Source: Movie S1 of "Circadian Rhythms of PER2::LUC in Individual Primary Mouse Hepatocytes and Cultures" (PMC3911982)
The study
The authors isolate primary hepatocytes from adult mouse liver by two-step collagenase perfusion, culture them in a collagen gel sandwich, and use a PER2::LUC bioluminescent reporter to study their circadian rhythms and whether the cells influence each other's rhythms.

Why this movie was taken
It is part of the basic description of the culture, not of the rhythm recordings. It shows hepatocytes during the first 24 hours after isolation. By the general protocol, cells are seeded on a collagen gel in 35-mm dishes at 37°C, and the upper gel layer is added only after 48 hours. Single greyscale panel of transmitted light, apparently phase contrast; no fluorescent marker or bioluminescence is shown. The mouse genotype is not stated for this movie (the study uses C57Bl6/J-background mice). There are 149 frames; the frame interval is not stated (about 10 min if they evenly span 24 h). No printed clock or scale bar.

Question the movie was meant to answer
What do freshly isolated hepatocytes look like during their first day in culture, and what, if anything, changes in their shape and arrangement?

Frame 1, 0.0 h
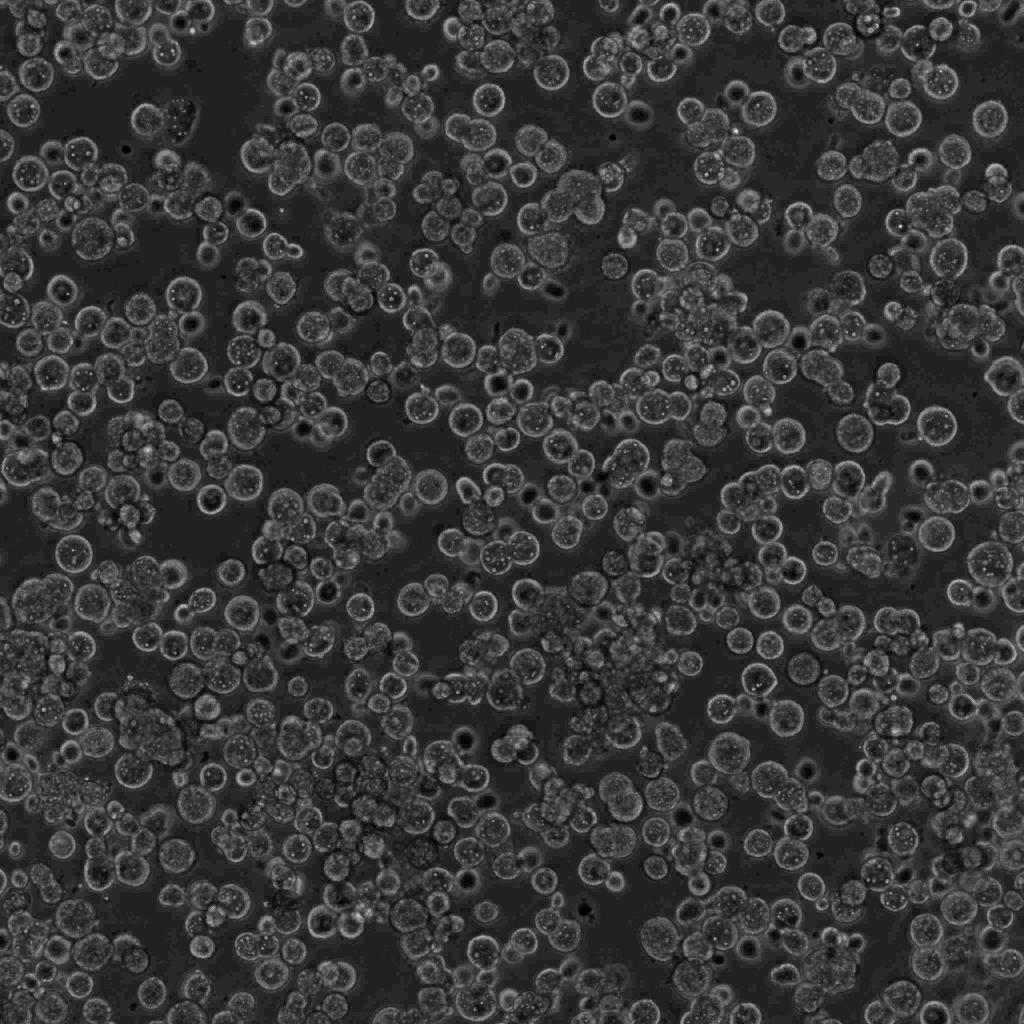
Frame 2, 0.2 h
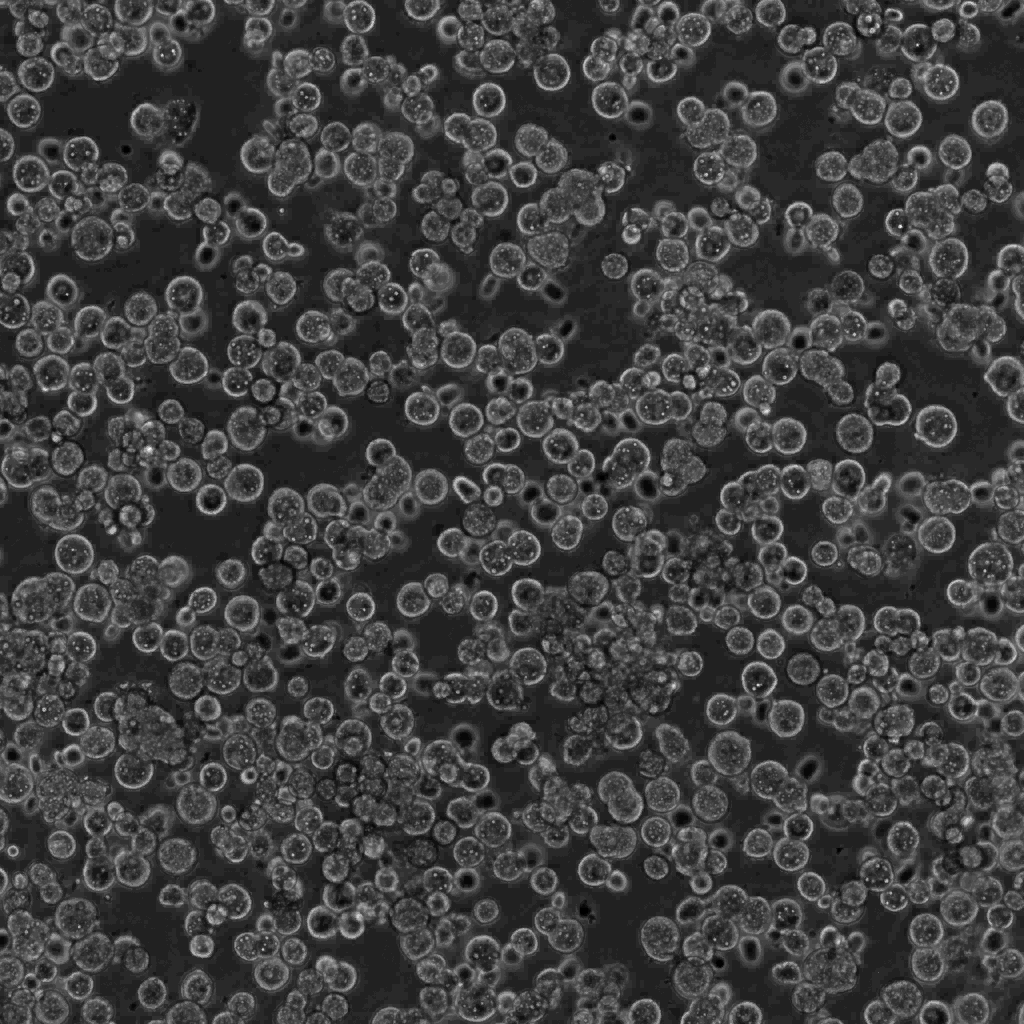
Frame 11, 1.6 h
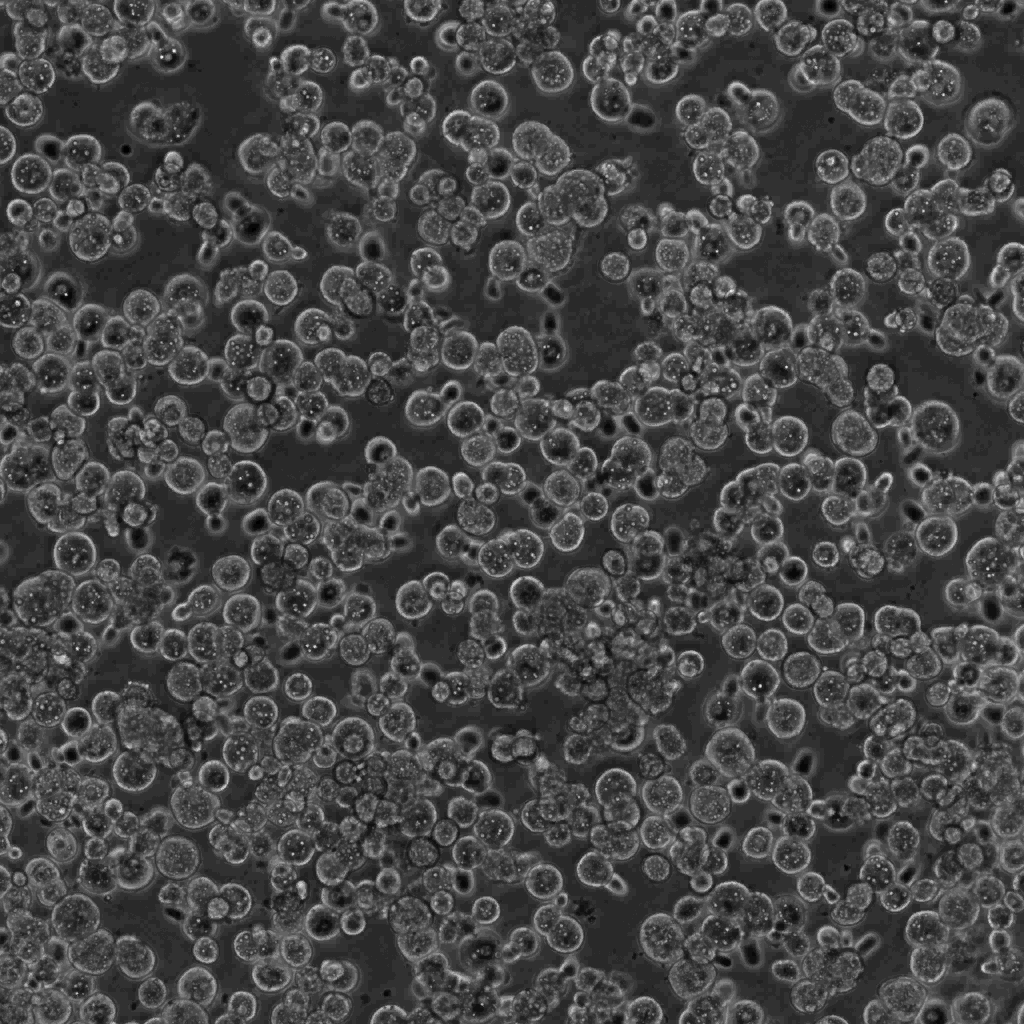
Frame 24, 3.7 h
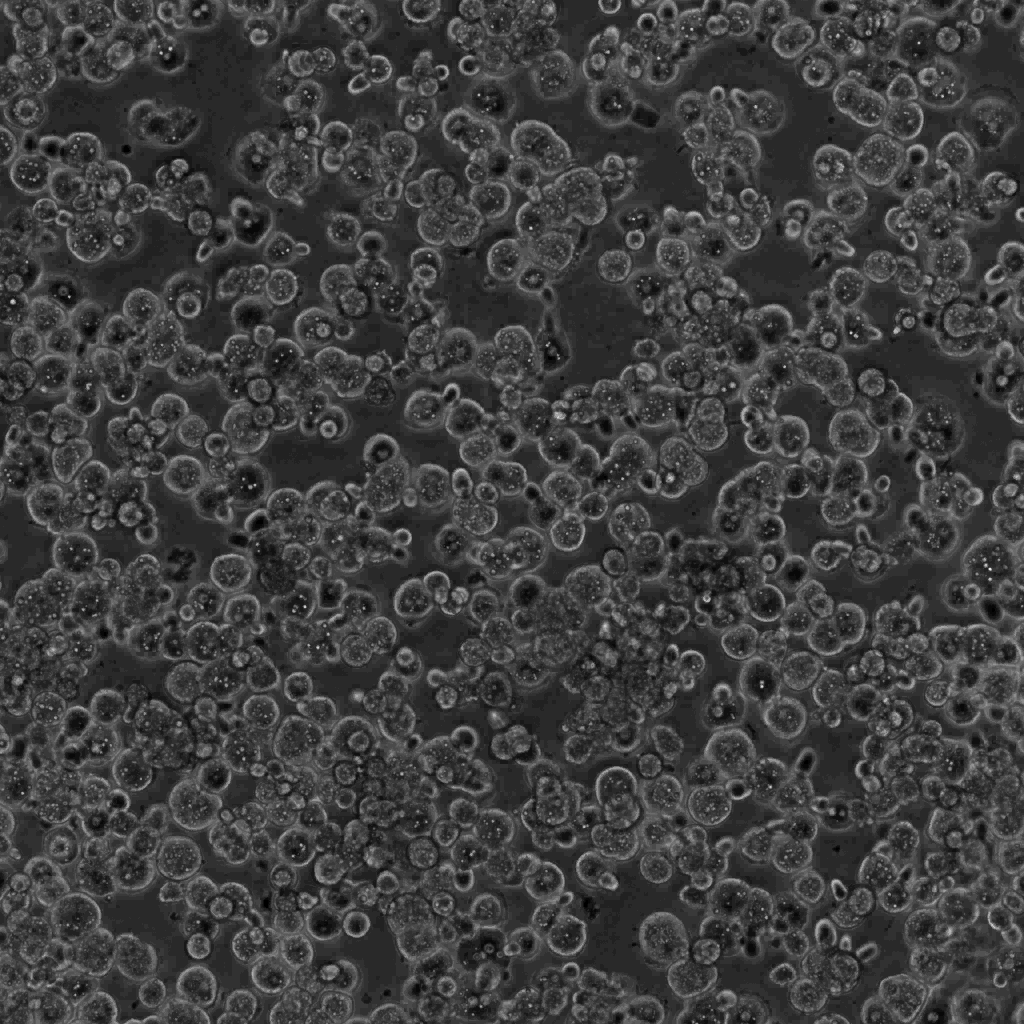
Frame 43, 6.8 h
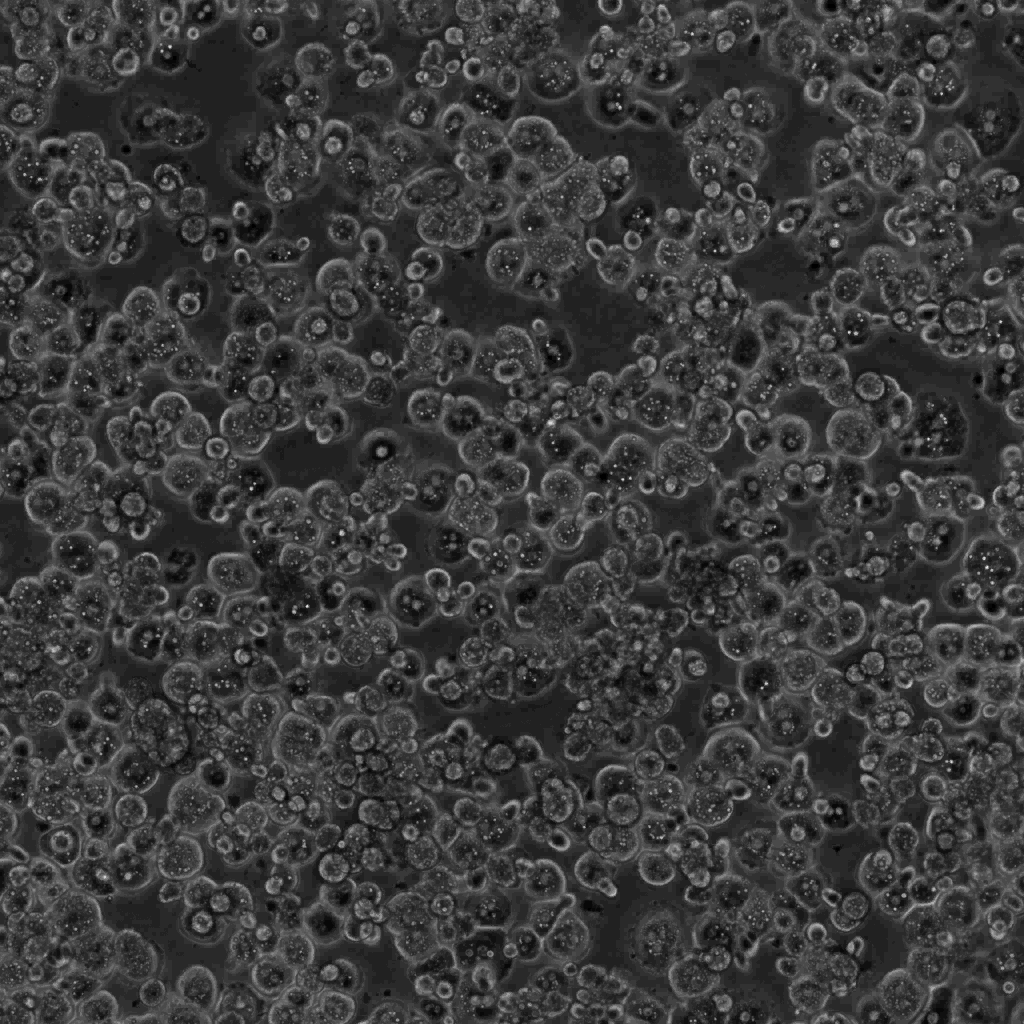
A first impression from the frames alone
Initial cell texture may predict when a hepatocyte spreads. Seen: at 0 h some cells are smooth-rimmed with a few bright granules, while others are evenly mottled, often lobed. Several mottled examples stay domed to about 12-16 h, after many smooth-rimmed neighbours have become polygonal. At least one, left of the large spread cell, then appears as a flat cell with nucleus-like discs, so a mottled look is not always a sign of death. Inference: mottling could mark multicellular remnants, isolation injury with slow repair, or a thicker or higher-ploidy cell. This offers a cell-intrinsic explanation for the asynchrony that the notes attribute mainly to access to gel.

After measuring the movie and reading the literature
Mottled liver cells are seldom earliest to flatten
In one dish of freshly plated mouse liver cells, evenly grainy, faint-rimmed cells were rarely among the first to flatten, but once only cell outlines were judged they did not stay round longer than other cells.

The strict test came out against the strong form of this idea. When I hid the cell interiors and judged only outlines, mottled cells did not stay round longer: 21 of 48 more mottled and 19 of 47 less mottled cells were domed in at least two of three later frames. The weak overall trend (rho 0.24) is not significant once free gel is allowed for (p=0.11). No second phase-contrast movie exists to repeat the test, and no dye or z-stack exists to test a cause.

What is seen is narrower. Freshly isolated hepatocytes land as balls and flatten into a polygonal sheet, not together. The first reader's examples hold. The round mottled cell beside the large spread cell remains a dome to about frame 80 and ends flat with two nuclear discs, while two smooth cells are flat by about frame 31. The two named lobed bodies later show several nuclear discs and look like undissociated clusters.

I measured interior brightness against rim in frame 1; this repeats in frame 4 and is unrelated to size or measured crowding. Scoring later frames in random order with interiors visible gave a strong gradient: by frame 71, 25 of 27 of the least mottled quarter were flat, against 9 of 27 of the most mottled (107 cells, rho 0.48). It held in areas I had not inspected before (n=63) and in non-overlapping cells (n=35), but not significantly in the most open ones (n=28).

Comparing the two scorings explains much of this. Mottled cytoplasm tends to stay mottled and so reads as unflattened. What remains by outline is at the early end: 14 of 47 less mottled but 2 of 48 more mottled cells had no dome in any of frames 31, 51 and 71 (p=0.0009). I chose that split after seeing the data, and among cells still domed texture says nothing (rho -0.04, n=79).

So the examples are real and the general claim is partly supported: clear-centred cells are over-represented among the earliest to flatten in this one field. Whether this is intrinsic is untested. A dim rim could mean a cell lying higher, a thicker cell, or one injured during isolation; radius gives no support to ploidy.

The paper says only that cells flatten and make contact, and Figure 1 shows no time course; Figures 4 and S1 are rhythm data. The nearest paper opened, PMC7345357, treats spreading as a population average set by substrate. A fresh culture scored by outline only, with a z-stack and viability dye at plating, would settle it.

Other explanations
1) Scoring carry-over only (mottled cells read as domed because mottled). For: rho falls 0.48 to 0.24 on masking and doming for two or more frames is equal (19/47 vs 21/48). Against it being everything: 14/47 vs 2/48 at the early end. Contributes 0.8; whole story 0.4.
2) Height or focus: a cell above the gel would have a dim rim and attach late. For: a dimmer frame-1 rim goes with later flattening (rho -0.43). Against: texture is unrelated to crowding, and the interior-visible result persists in non-overlapping cells (0.46, n=35). No z-stack, so untested (0.35).
3) Isolation injury or dying cells. For: reported viability 85-94%. Against death alone: 0.42 without never-flat cells (n=96), and cell A ends flat with two nuclear discs. Repair is untested (0.3).
4) Multicellular remnants. For: 2 of 2 lobed bodies named by the first reader (B, C) later show several nuclear discs. It is a poor account of round cells. About 0.8 for B and C, 0.15 for round cells.
5) Size or ploidy: radius unrelated to texture (0.05) or timing (-0.02). DNA content and nuclei were not counted (0.07).
6) Crowding alone: with interiors visible, rejected (t=6.2; 0 of 5000 stratified shuffles). With interiors masked it cannot be rejected (partial 0.17, p=0.11). About 0.25.

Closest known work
Nearest opened: PMC7345357 (passages). Mouse hepatocyte spreading depends on substrate stiffness and collagen, and it cites area doubling in the first 12 h on stiff gels. Same cells and time window; population averages, no starting texture. Left as new: only the tentative per-cell link between starting texture and being among the earliest to flatten.
PMC13511627 (passages): rat hepatocyte live imaging; undissociated doublets, triplets and clusters, and islets derived from them. Supports reading lobed bodies as remnants; no timing by texture.
PMC9952008 (passages): review; polygonal, binucleate form as the usual criterion.
PMC2244635 (passages): mouse isolation with density gradients; no per-cell spreading seen.
PMC10690954 (not opened): image analysis of pancreatic cancer cell adhesion and spreading.
Ten searches are a limited check.

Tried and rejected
Mottled cells stay domed longer, by outline: not supported, 19/47 vs 21/48. Masked association beyond free gel: p=0.11. Masked, non-overlapping cells only: rho 0.27, p=0.15, n=30. Automatic footprint growth: no association, but it failed validation, so it counts neither way. Radius: no effect. Field position: no effect. Drift: none; exposure change does not explain the score. Local granule contrast runs the other way (rho -0.30 visible, -0.31 masked), and bright granules go with early flattening (-0.36 visible, -0.12 and not significant masked); so 'mottle' here means a bright even interior with a dim rim, not contrasty grain. Limits: one scorer; crops centred on starting positions; masked scoring followed the first, by the same scorer on an overlapping sample; I had seen some cells' outcomes first, though excluding those areas did not weaken either result (0.56, n=63; 0.33, n=52). Not possible here: repeat culture, z-stack, viability or DNA dye.

